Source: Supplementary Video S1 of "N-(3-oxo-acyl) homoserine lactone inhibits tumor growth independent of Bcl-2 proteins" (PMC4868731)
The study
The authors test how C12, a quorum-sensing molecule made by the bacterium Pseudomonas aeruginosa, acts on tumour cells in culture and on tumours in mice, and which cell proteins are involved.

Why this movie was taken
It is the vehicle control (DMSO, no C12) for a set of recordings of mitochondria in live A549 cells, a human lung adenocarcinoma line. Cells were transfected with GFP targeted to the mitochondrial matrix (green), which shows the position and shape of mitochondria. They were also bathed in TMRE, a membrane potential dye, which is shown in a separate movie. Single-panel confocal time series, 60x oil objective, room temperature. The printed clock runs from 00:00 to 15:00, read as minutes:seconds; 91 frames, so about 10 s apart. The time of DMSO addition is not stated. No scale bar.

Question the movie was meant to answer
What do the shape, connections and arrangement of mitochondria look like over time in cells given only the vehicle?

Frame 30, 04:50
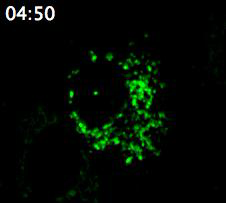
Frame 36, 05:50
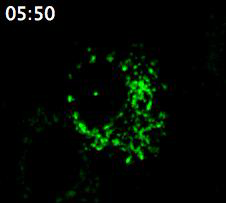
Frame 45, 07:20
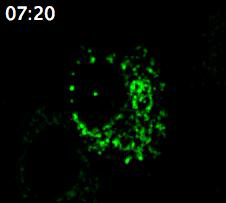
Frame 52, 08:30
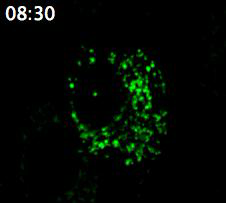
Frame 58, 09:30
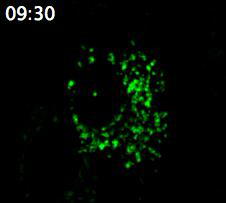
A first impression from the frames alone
A mitochondrion rounds up, moves abruptly along the nucleus and leaves a small dim body behind. Seen: at frame 42 the body is elongated. By frames 44-45 it is round, bright and displaced up the nuclear border, with a small faint body near its old position. The same neighbourhood produced a small tip-derived bead at about frames 23-24, so a small unequal piece may have been released there twice. Known from other work: division near a mitochondrial tip can yield small daughters that differ in potential and fate from midzone division products. Inference: this could be repeated peripheral division, with the move being recoil after a tether or bridge breaks. The sudden change of shape, position and number together is more than ordinary sliding. The faint body could instead be a neighbour entering the focal plane.

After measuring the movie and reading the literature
A mitochondrion parts from a previously separate bead
In one event in one cell, a mitochondrion beside the nucleus rounds up and jumps away from a small dim body, but a body like it was already separate at that place before the two came together, so the cutting-off of a new piece is not shown.

Two tests this reading would need are lacking or mixed. Nothing here shows whether the two bodies fused while together, and an attempt to show the bead as a distinct bump throughout contact gave a mixed answer. All statements rest on one event in one cell.

On the thin side of the nucleus an isolated mitochondrion does what the first reader saw. Between frames 43 and 45 it is round and moves about 11 pixels up the nuclear border, leaving a small dim body near its former position. Its two steps, 5.4 and 5.8 pixels, are the largest of 90; the next is 3.5. The TMRE movie of the same cell gives the same two steps. A fixed nuclear speck hardly moves and frame differences do not peak then, so drift, splicing and refocusing do not explain it.

The proposed new release is not shown. A separate bead was already at that place in all nine frames 24-32 in GFP, and in seven of nine in TMRE. The large mitochondrion came down onto it at frame 33 and parted at 44. The bead is about as bright before (806-959) as after (817-1019), and so is the large body. This fits contact, or brief fusion, followed by parting. I put it at about 75%.

Evidence against that reading is real. Peak finding separates no bead in the eleven contact frames in either dye. By eye a bump is visible in GFP, and GFP asymmetry there exceeds all eleven neighbouring control frames, but only two of eleven exceed the full set of 23 controls, and TMRE shows no excess. So absorption and a second division remain possible. The bead's GFP also fell from 1541 to 806 between frames 24 and 28, when a faint link to the mitochondrion below was seen.

The earlier part of the finding has support: a tail at frames 15-20 and a bead on a thin neck at 22-23 look like one unequal separation. A second is unproven. Recoil, transport and fission proteins are untested. TMRE does not mark the bead as depolarised relative to the large body, though it lies mostly below the median of similarly dim mitochondria.

The source paper gives only cell averages: Supplementary Figure S5, its text and Figure 2 show no single event. The nearest opened paper counts such fission-fusion pairs in HeLa and fibroblasts, and tail-autotomy fission matches the earlier tail and bead. What remains is one more example, in A549.

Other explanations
(1) Division at 43-44 giving the small body (about 15% for a new piece unrelated to the earlier bead). For: the bead is not resolved by peak finding in frames 33-43, and TMRE shows no bump; if the bead had fused, the parting is formally a fission, of a kiss-and-run or fission-fusion pair. Against: an equal bead stood there before contact; large-body GFP is the same before and after (mean of a check values 4795 and 4784), where a genuinely new bead of about 900 would cost it, unless the old bead had been absorbed. (2) Recoil after a tether breaks: for, two consecutive largest steps with rounding one frame earlier; against, no tether is seen at 42-44 and rounding also occurred at 36-37 without a jump. At 10 s per frame recoil and transport cannot be separated; untested. (3) Focus exchange, another mitochondrion or neighbour entering the plane (about 8%): against, both dyes, steady brightness of both bodies, no global focus change at 43-45; single plane, so not excluded. (4) Drift, splice or compression (about 2%): speck, frame differences and second dye speak against. (5) Daughter of low potential: bead TMRE/GFP 0.78-1.03 before and 0.87-1.26 after, above the large body (0.67-0.92) but mostly below the median of other dim isolated mitochondria (1.21, quartiles 1.00-1.40). Ratio varies with brightness and green is near clipping, so neither loss nor equality is shown.

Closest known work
Nearest opened: PMC3359327, which counts fusion-then-fission and fission-then-fusion pairs between neighbouring mitochondria in HeLa and MEF cells at 15-20 s frames. Same: a bead separates, meets a mitochondrion again and parts. Differs: A549, 1 event, fusion not shown here. PMC10998583 (opened): tail-autotomy fission, 6.8-14.3% of spontaneous fissions; same as the tail and bead of frames 15-24; differs in outer-membrane label and in no re-contact in the passages read. PMC7478960 (opened): thin tubules extend and retract by KIF5B; follows nucleoids. PMC9626967 (review, opened): transient kiss-and-run fusions are nearly half of fusions, citing Liu 2009 (not in the open collection). PMC13486221 (opened): defines peripheral fission (within 25% of an end), citing Kleele 2021 (not opened). Left as new: nothing beyond one more example in A549.

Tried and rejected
Bump test during contact: mixed, positive against neighbouring frames in GFP only, control set chosen after seeing the result for frames 1-12; not used as proof. Two-Gaussian fits in frames 33-43 were unstable, with TMRE/GFP of the bead from 0.33 to 4.5, including 0.41-0.52 at 38-40; dropped. Bead versus large-body TMRE/GFP difference dropped as evidence on matrix mixing because the ratio varies with brightness. Claim that the bead kept its content since pinching withdrawn (1541 to 806). Fate after frame 51 not claimed: the bead dims to 404 at frame 52, at the global focus change. Cross-movie jump counts not used. Link with vehicle addition at about frame 31, contact at 33: one event, no basis.

